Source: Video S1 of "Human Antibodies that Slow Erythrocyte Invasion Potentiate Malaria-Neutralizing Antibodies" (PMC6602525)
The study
The authors isolated monoclonal antibodies from people given a PfRH5-based vaccine. PfRH5 is a protein of the merozoite, the form of Plasmodium falciparum that enters red blood cells; it binds the red cell receptor basigin. They test what the different antibodies do, alone and combined.

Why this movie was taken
It is one of a set of live recordings comparing antibodies. Synchronous 3D7 clone parasites were grown in human red blood cells, and late-stage schizonts (infected cells full of merozoites) that looked ready to rupture were filmed at 37 °C. The antibody here is probably R5.011, an anti-PfRH5 antibody, at 500 µg/mL; other movies use a control antibody against Ebolavirus or another anti-PfRH5 antibody. Transmitted light, 63x objective, single grey panel, no fluorescent marker. Acquired at 4 frames per second; the printed clock, apparently in seconds, runs from 0 to about 300. No scale bar is visible in the first or last frame. Any arrows were added by the authors.

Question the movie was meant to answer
With this antibody present, how do merozoites and red blood cells behave after the schizont ruptures, and how long does each step take?

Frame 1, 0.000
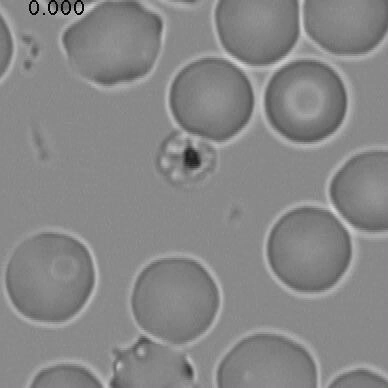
A mature schizont of *Plasmodium falciparum* is poised to release its merozoites among human red cells. It still sits as one rounded, compact body against a neighbouring red cell; its dark core is haemozoin, the crystallised waste of digested haemoglobin, and the pale lobes packed around it are probably merozoites. It looks paler and smaller than the red cells, as expected once the parasite has consumed most of its host's haemoglobin. An outline still encloses the cluster, so egress has not visibly happened.

In other recordings, egress scatters merozoites within seconds. They attach and deform a red cell, PfRH5 engages basigin, a tight junction forms and the parasite drives itself in, after which the host often crenates transiently. An antibody on PfRH5 could block the basigin step, change its pace or leave it intact, so the durations of contact, deformation and entry matter as much as success.

Most surrounding red cells are smooth and are potential hosts. One angular cell and one spiky, crenated cell are already misshapen, so their shape cannot be a response to this schizont's merozoites. The faint rings in two others could be central dimples or, in the smaller case, perhaps an earlier parasite; this frame cannot decide.

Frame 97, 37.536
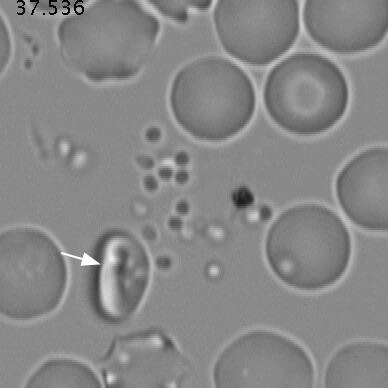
The schizont has ruptured and freed its merozoites, so egress goes ahead with the antibody present. The enclosing outline is intact at 3.1 s and gone by 4.7 s; by 12 s the merozoites are separate bodies, leaving the haemozoin behind as a compact residue. Most drift apart rather than locking into one clump, which argues against gross antibody-driven agglutination.

The nearest uninfected red cell then responds. Merozoites reach its rim at about 22 s, the rim dents beside them by 23.5 s, and the cell is tipped and folded by 25 s, so strong deformation follows contact within 2–3 s. It turns edge-on near 29 s and again at 31–33 s, opening partly by 37 s, with small bodies on or beside it, probably merozoites. In other work, such deformation depends on EBA and Rh adhesins and the parasite's actomyosin motor, before PfRH5 engages basigin (PMC4344246), so an anti-PfRH5 antibody need not prevent it. Some of the narrowing is probably the cell turning edge-on.

Another merozoite now appears to overlie the red cell on the haemozoin's far side. No entry is visible yet.

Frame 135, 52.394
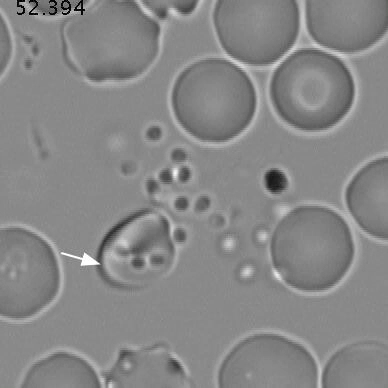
The arrowed red cell goes through a second bout of deformation with merozoites still attached, so adhesion and the parasites' pulling persist with the antibody present. It opens to an almost round face near 40 s, is folded and narrow by about 45 s, then reopens by 50 s, still angular and tilted at 52 s. Two merozoites lie over its face and at least one stays at its edge. Several motors pulling from different points could probably rock and buckle the cell this way, although tumbling contributes to the narrowing.

The two overlying merozoites remain distinct, compact bodies, and this view cannot tell whether they are on the surface or inside. No merozoite is seen sinking through the rim, and no spiky post-entry crenation has appeared, so entry is unproven.

The red cell near the haemozoin has small bodies, probably merozoites, at its margin from about 42 s but stays round. Contact alone therefore does not guarantee strong deformation. Other merozoites remain free in a loose group.

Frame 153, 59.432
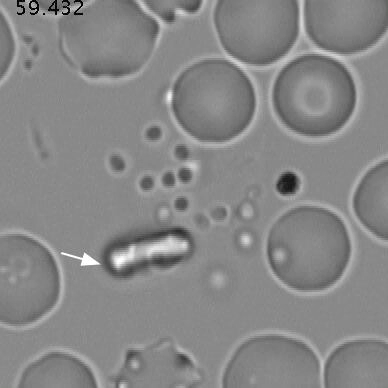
The arrowed red cell turns onto its edge, with no sign yet that a parasite has entered. It folds along one side by about 55 s and is a thick bar from 56 s, still slowly swinging at 59 s. Its length roughly matches the diameter of its face-on neighbours, so much of this narrowing is probably orientation rather than constriction. Those neighbours stay flat, so merozoites pulling unevenly on the membrane probably supply the torque, rather than bulk flow.

The two merozoites over its face shift with the fold at 53–55 s, then become hard to separate from the cell. The uneven, dark lower flank could be merozoites held on that face, but entry cannot be excluded. The one at its edge is no longer distinct there by 56 s and may have detached.

Meanwhile, a pale, out-of-focus body, probably a merozoite, drifts to the rim of the red cell above by 58 s, and another overlies the cell near the haemozoin. Both cells stay round, so contact again comes without visible deformation.

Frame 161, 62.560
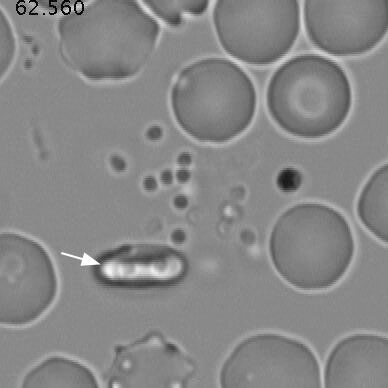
The arrowed red cell begins to roll back from its edge, still without visible evidence of entry. Its long axis swings level by 62.6 s and the bar widens as part of one face comes into view. Its length barely changes, which supports tilting as the main cause of the narrowing. The uneven lower flank has smoothed out, so the dark patch there was probably a fold rather than merozoites held in place.

A rounded body, probably a merozoite, lies within the bright band, but it could be on the surface or inside. Another bulges from the rim at 61 s and is separate by 62.6 s as the cell swings away. It was therefore only loosely attached, or merely overlapping.

Contacts elsewhere are also brief or mobile. The body over the red cell near the haemozoin reaches its rim and then leaves, while the one on the cell above shifts from the rim onto its face. Both hosts stay round, so neither encounter visibly progresses to strong deformation.

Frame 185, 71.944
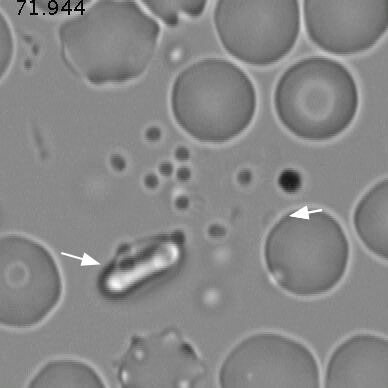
The arrowed red cell keeps rocking while its merozoites stay attached, so adhesion outlasts repeated turning with the antibody present. It shows part of one face at 64 s, turns edge-on at 66 s, half reopens, widens to an oval at 70 s and is narrow and oblique again by 72 s. Two bodies keep roughly their spacing on that face; when it turns edge-on they sit along its lower flank and appear to protrude. This favours merozoites on the surface, although partial embedding cannot be excluded. It also revives the reading that the uneven flank near 59 s was merozoites rather than a fold. A third body remains at the rim. The one at the far end is a nearly stationary free merozoite that the cell swings into.

The body on the cell above has detached by 66 s, leaving its host round. The authors' new arrow marks the haemozoin-side red cell, where a faint body, possibly a merozoite, reached the rim by 70 s; that cell has not deformed.

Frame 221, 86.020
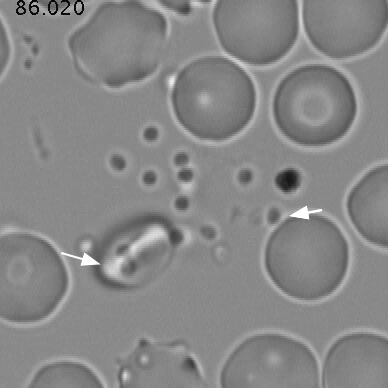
The arrowed red cell keeps pivoting about its merozoites, which favours parasites on or beside its surface rather than inside it. From 72 to 84 s it rocks only slightly, half-tilted; by 86 s it opens to an oval. One merozoite projects from its flank as a separate bead until 84 s, then lies over the face at 86 s with almost no movement of its own, as the cell has swung across it. Its neighbour barely shifts either. They probably lie along the hinge, perhaps bound to both cell and coverslip, though either could still be partly embedded.

The body at the far end stays in contact throughout, so my reading of it as free may be wrong; it could be attached. No crenation is visible.

At the second arrow, a merozoite reaches the haemozoin-side cell by about 77–79 s and stays at its rim. Others, out of focus, drift over the cell above. Both hosts remain round, so this contact has not led to visible deformation.

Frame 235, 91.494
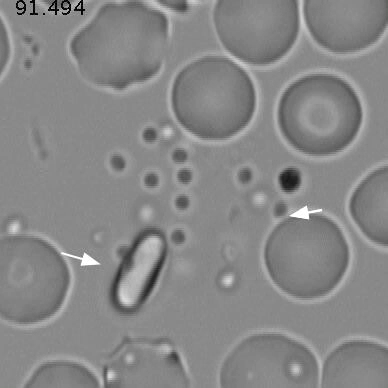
The arrowed red cell swings through nearly a quarter turn around its merozoites, and its edge-on view gives the clearest evidence so far that at least one parasite is still outside. The cell opens to a broad oval near 87 s, turns edge-on by 89 s and hardly moves after 91 s. The two bodies on its face barely shift, so they may be anchoring it. One now protrudes as a bead from the flank. The other probably sits in the dark notch beside it, where the membrane could be indented or partly wrapped around the parasite; early entry cannot be excluded there. Adhesion has thus lasted about a minute with the antibody present, without proven entry or crenation.

The body at the far end stays put as the cell swings clear of it, which restores my earlier reading that it is free.

Drifting bodies clear the face of the cell above, while the merozoite at the second arrow remains at the haemozoin-side cell's rim. Both hosts stay round.

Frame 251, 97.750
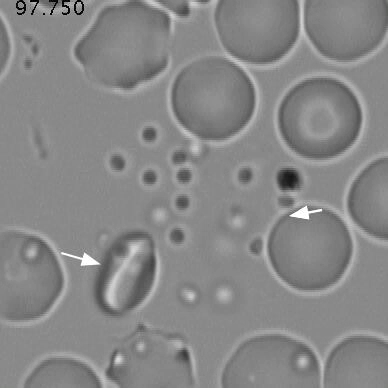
The arrowed red cell turns back from its edge around an attached merozoite that barely moves, so adhesion persists past a minute with the antibody present and entry is still unproven. The cell holds edge-on until about 92 s, then broadens steadily to an oblique oval. The merozoite that protruded from its flank is overlapped by the swinging cell by 97 s. It now lies inside the outline, but because the cell moved over it, this is overlap rather than invasion. A faint rounded feature on the bright band may be its neighbour; its depth is unclear. No crenation follows.

At the second arrow, the haemozoin-side cell shifts slightly and its rim merozoite moves with it while the haemozoin stays put. That suggests real attachment, although the cell could be pushing it. A second merozoite comes into focus, drifts over and reaches this cell's side by 97 s. The host stays round, so neither contact has produced strong deformation.

An out-of-focus body, probably another merozoite, moves from the rim to over the face of the red cell beside the first arrow.

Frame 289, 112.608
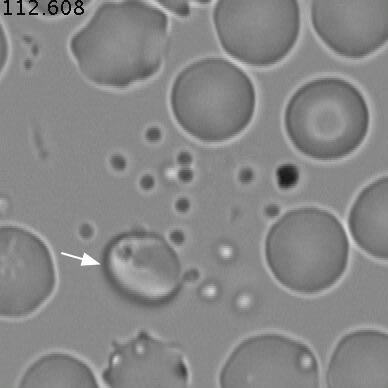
The arrowed red cell swings around its attached merozoites and opens its face again, so adhesion has now lasted well over a minute with the antibody present. The cell turns more upright by 103 s, when its ends briefly taper, perhaps from membrane tension, and its lower end meets a spike of the crenated cell. It then opens from 108 s to a broad oval at 112.6 s. A compact body near one end barely moves while the cell swings, consistent with an anchored merozoite. Its neighbour reappears beside it at 108–110 s, then fades. That could be a focus change or sinking into the cell, so entry remains unproven. No crenation follows.

Another merozoite reaches the upper rim by 110 s and a further one the opposite flank by 112.6 s; both could be passing contacts.

On the haemozoin-side cell, the rim merozoite shifts about one body width by 100 s, then stays beside the cell, so it was less fixed than I suggested. The second merozoite leaves by 103 s, and other bodies cross the host briefly. It stays round.

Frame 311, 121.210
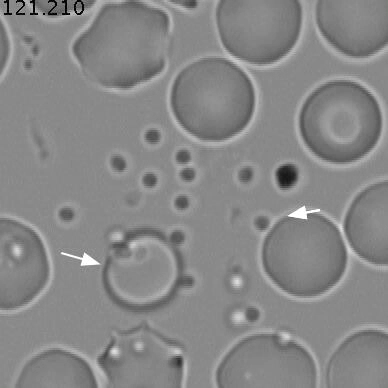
The arrowed red cell rolls almost fully face-on while keeping its merozoites, so adhesion continues with the antibody present. It widens from an oval to a near-circle by about 119 s, so tilt explains much of its earlier narrowing. Even face-on, though, it is only about four-fifths as wide as it was before contact, and clearly smaller than its neighbours. The cell has therefore probably begun to contract or round up, which would also help to give its thick dark border and pale centre; height relative to focus may contribute. There is no crenation.

The merozoite that faded near 112 s is visible again by 114 s, so a focus change explains it better than entry. As the cell turns, its partner comes to lie in a small notch in the rim, distinct by 119–121 s, with an out-of-focus body just outside. The membrane may be indented there, but overlap could mimic this, so entry remains unproven.

The upper-rim merozoite stays put. One on the opposite flank briefly appears pointed near 116 s, then protrudes as a bead; both now look attached rather than passing.

At the haemozoin-side cell, the merozoite slides about a body width along the rim without deforming its host, suggesting weak contact.

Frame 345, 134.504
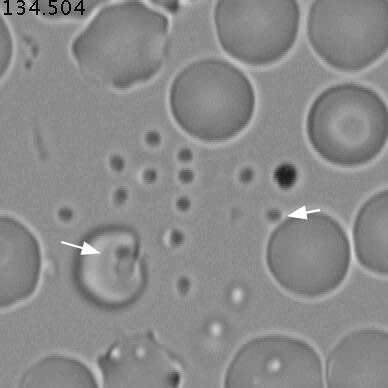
The arrowed red cell stays tethered at one site and now swings around it, with the membrane there visibly indented, so strong attachment and local deformation persist with the antibody present. The notch and its merozoites barely move, while the cell's body passes from one side of them to the other between about 125 and 134 s. From 130 s the flank beside them folds inward and stays flattened. Because the dent turns with the cell and keeps its merozoites, real membrane deformation now explains it better than chance overlap. The adhesins and perhaps the parasite motor probably hold it.

Between about 127 and 134 s the darker merozoite passes from the notch to inside the outline while the rim closes over it, and a fainter round body lies beside it. This is the best candidate for entry on this cell so far, but the cell swings at the same time and a deep infold could carry parasites there without enclosing them. There is no crenation.

The upper-rim and flank merozoites stay behind as the cell leaves them by 128 s, so my earlier reading that both were attached was wrong, or their bonds were weak.

At the haemozoin-side cell, the merozoite slides back along the rim toward the arrow, and its host remains round.

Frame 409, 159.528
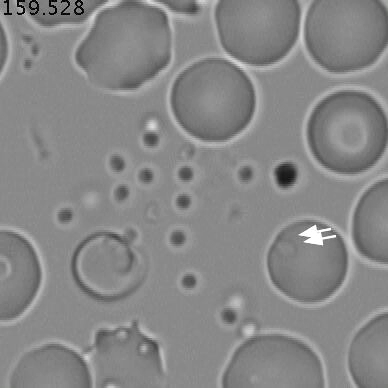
The haemozoin-side red cell now appears to take in a merozoite, the clearest invasion in this recording so far. After nearly 70 s at the rim, the parasite is still a full bead outside at 147 s. Its outer part then shrinks at one spot from 148 to 150 s while a pale body appears just inside, and nothing is left outside by 151 s. The host moves little, so this passage of about 4 s fits entry through the rim better than sliding over the face. The rim is briefly flattened there, and a faint ring lies further in by 155–159 s, at the authors' arrows; sealing of the vacuole is not visible. In other work internalisation takes about 10 s (PMC10529537), so its start may be hidden. Entry came without strong deformation, so my "weak contact" reading was too dismissive.

The first red cell, whose arrow is gone, stops rocking and rounds up between 142 and 152 s, to about 70% of its original width. Its centre looks pale, but the light it removes in total matches that before contact, so it has kept its haemoglobin and become thicker rather than lysed. In other work a red cell rounds up after entry (PMC10529537); here a response to parasite discharge or to entry is plausible, without spikes. A curved infolding persists beside a merozoite still outside the rim. The two bodies on its face are no longer distinct, which does not prove entry.

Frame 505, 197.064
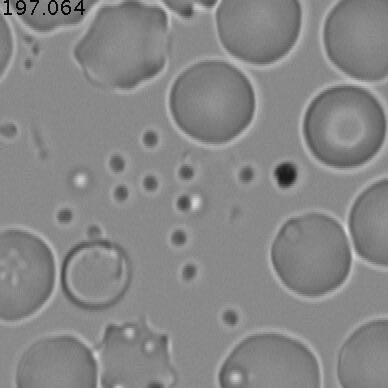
The haemozoin-side red cell keeps its new inclusion, which strengthens the case that a parasite entered despite the antibody. The faint ring persists for almost 40 s and travels with the cell as it shifts, ending nearer the rim, whereas bodies that merely overlapped other cells soon parted from them. By about 190 s the host's smooth outline becomes slightly angular around its upper margin, and it remains so at 197 s. This may be early echinocytosis, which in other work follows most but not all entries (PMC4344246), but there are no spikes yet and contact with its neighbour could also shape it.

The first red cell keeps a persistent infold and becomes a compact, round outline about three-quarters as wide as at the start. It still removes as much light as before contact, so the pale look of its centre reflects its rounded shape and focus rather than haemoglobin leakage. The cell appears stably contracted, still without spikes. A merozoite is still outside its rim, though it may not be the same one throughout.

About ten merozoites remain almost stationary away from red cells, probably settled on the coverslip. Another crosses onto the large lower cell without deforming it.

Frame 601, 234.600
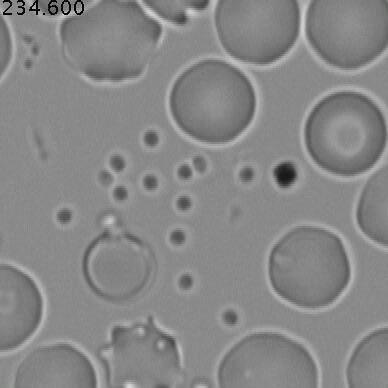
The haemozoin-side red cell keeps its inclusion for more than 75 s, which favours a parasite sealed inside despite the antibody. The faint ring travels with the drifting cell, shifting only along the inner margin, and is a less distinct streak by 234 s, probably from a change of focus or tilt. The host separates from its neighbour by about 209 s yet remains slightly angular, so that contact no longer explains its shape. Mild echinocytosis is plausible, but there are still no spikes.

The first red cell stays small and round, and drifts with a merozoite at its rim, so this attachment looks real. From about 203 s the membrane there appears interrupted or drawn outward beneath the parasite, while the infold becomes less obvious. Membrane tethering could explain this. A lasting open breach is unlikely, because the cell still absorbs as much light as before contact and so keeps its haemoglobin; the merozoite remains outside.

Most free merozoites stay settled, while a few drift among them. The one over the large lower cell leaves by about 203 s without deforming it.

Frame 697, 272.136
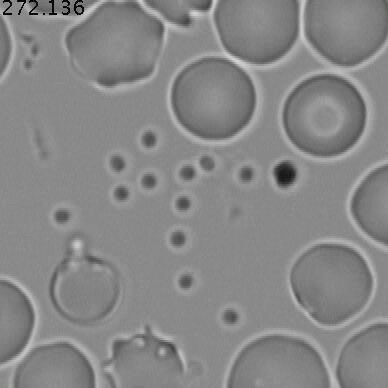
The haemozoin-side red cell dents where its inclusion meets the rim. The rim flattens there by 247 s, forms a concave notch with an inward fold by 253 s, and has largely sprung back by 260 s, leaving a small bright streak. That site turns with the cell from its upper to its lower flank, so the feature is bound to the cell. A vacuole beneath the membrane could fit, with the dent as late post-entry shape change, but so could a merozoite held in a membrane pocket or a tilting fold. Entry therefore remains likely rather than proven, and no spikes follow.

The rounded first cell drifts past a settled merozoite while its own stays attached, at times as a bead set off from the rim by a narrow neck. This supports a membrane tether over entry by this merozoite. The cell's total absorption is still unchanged, so its membrane has kept haemoglobin in.

Most free merozoites stay settled; one near the large lower cell looks elongated, then round again, probably rocking on its attachment.

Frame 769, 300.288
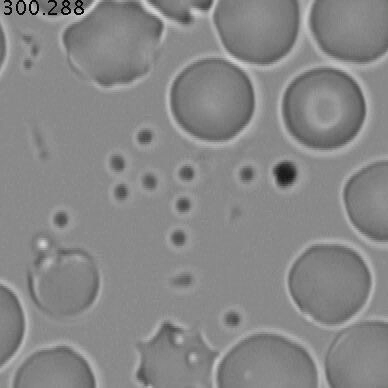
The recording ends about 150 s after the apparent entry with no spiky crenation on the haemozoin-side red cell. Its bright streak weakens from about 281 s to a faint trace at the lower rim, and no distinct parasite is resolved inside. The host stays smooth and only mildly angular. In other work, echinocytosis starts on average 30–40 s after entry but is missing from about a quarter of 3D7 invasions (PMC4344246), so its absence weakens my reading only a little: entry is likely, with sealing and survival of the parasite unproven.

The rounded first cell keeps its merozoite as it drifts and turns, and the bead and nearby infold turn with it. This durable attachment, still outside the cell, fits a stalled invasion attempt on a contracted cell that has not lysed, though antibody causation needs the control movie.

Most free merozoites stay settled. One is elongated from about 277 s onward, probably tipped onto its side, or perhaps losing its rounded form, as free merozoites can with some anti-PfRH5 antibodies (PMC10529537). Another fades by 291 s, probably leaving the surface. Neither reaches a host. The already crenated cell drifts against the large lower cell.

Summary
A *P. falciparum* schizont ruptures to free merozoites, which must bind and enter red cells within minutes. Here the schizont opened between 3 and 5 s and the merozoites had separated by 12 s, leaving the haemozoin behind. Merozoites reached the nearest red cell at about 22 s; it folded by 25 s, then rocked for nearly two minutes around them. Much of its narrowing was turning edge-on, but an indentation that moved with the cell (about 121–134 s) points to real membrane deformation, probably from adhesins and the parasite motor. One merozoite passed from this notch to inside the outline at about 127–134 s, with enclosure unresolved. The cell was already narrower by 121 s and had rounded to about 70% of its original width by the 150s. The light it absorbed in total did not change, so it contracted without losing haemoglobin. Another merozoite stayed tethered outside it to 300 s.

Beside the haemozoin, a merozoite reached a second red cell at about 78 s, slid along its rim and passed through it between 147 and 151 s. The resulting faint ring travelled with the cell but became indistinct by 300 s. About ten merozoites never visibly entered a cell and stayed settled away from hosts.

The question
The movie answers this largely. With the antibody present, egress, attachment, strong deformation and probably entry all proceed. On the first cell, deformation followed contact within 2–3 s and lasted about two minutes, ending in rounding, with entry possible but unproven (frames 37.536, 134.504, 159.528). On the second, contact to start of entry took nearly 70 s and the visible crossing about 4 s (frames 86.020, 159.528). In other work this pre-invasion period averages 9–13 s in untreated parasites (PMC4344246) and about 40 s, widely spread, with a control antibody; internalisation takes about 10 s (PMC10529537). The delay here thus lies before entry, as expected if R5.011 slows the earlier steps (PMC10529537, PMC7246332), but one or two events cannot establish slowing. In a companion recording, whose antibody is not identified here, a parasite lay inside its host about 30 s after contact, and that host rounded into a similar small, dark-rimmed body. No spiky crenation appeared in either contacted cell here by 300.288. Junction formation and sealing are not resolved.

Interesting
1. The first red cell rounded up and shrank in outline while a merozoite remained outside. It may have responded to parasite discharge at the membrane, or to an unseen entry in the infold. I am fairly confident that haemoglobin was kept, less so about the cause. Calcium and rhoptry reporters, with a membrane-impermeant dye, with and without antibody, would test it.

2. The second cell took in a merozoite with little deformation and no spiking over about 150 s. Echinocytosis is missing from about a quarter of 3D7 invasions in other work (PMC4344246), so this could be normal variation, or the parasite may have sat in an unsealed pocket. Confidence in entry is moderate. Membrane-labelled red cells, fluorescent merozoites, a calcium dye and longer three-dimensional recording would separate these.

3. The first red cell pivoted about nearly stationary merozoites, and later one hung from the rounded cell as a bead on a narrow neck. Parasites may bind coverslip and cell together, and a strong bond may draw out the membrane. I am moderately sure of the tether, less of coverslip binding. Non-adhesive coverslips, gentle flow and optical tweezers could test both, comparing antibodies for bond lifetime.

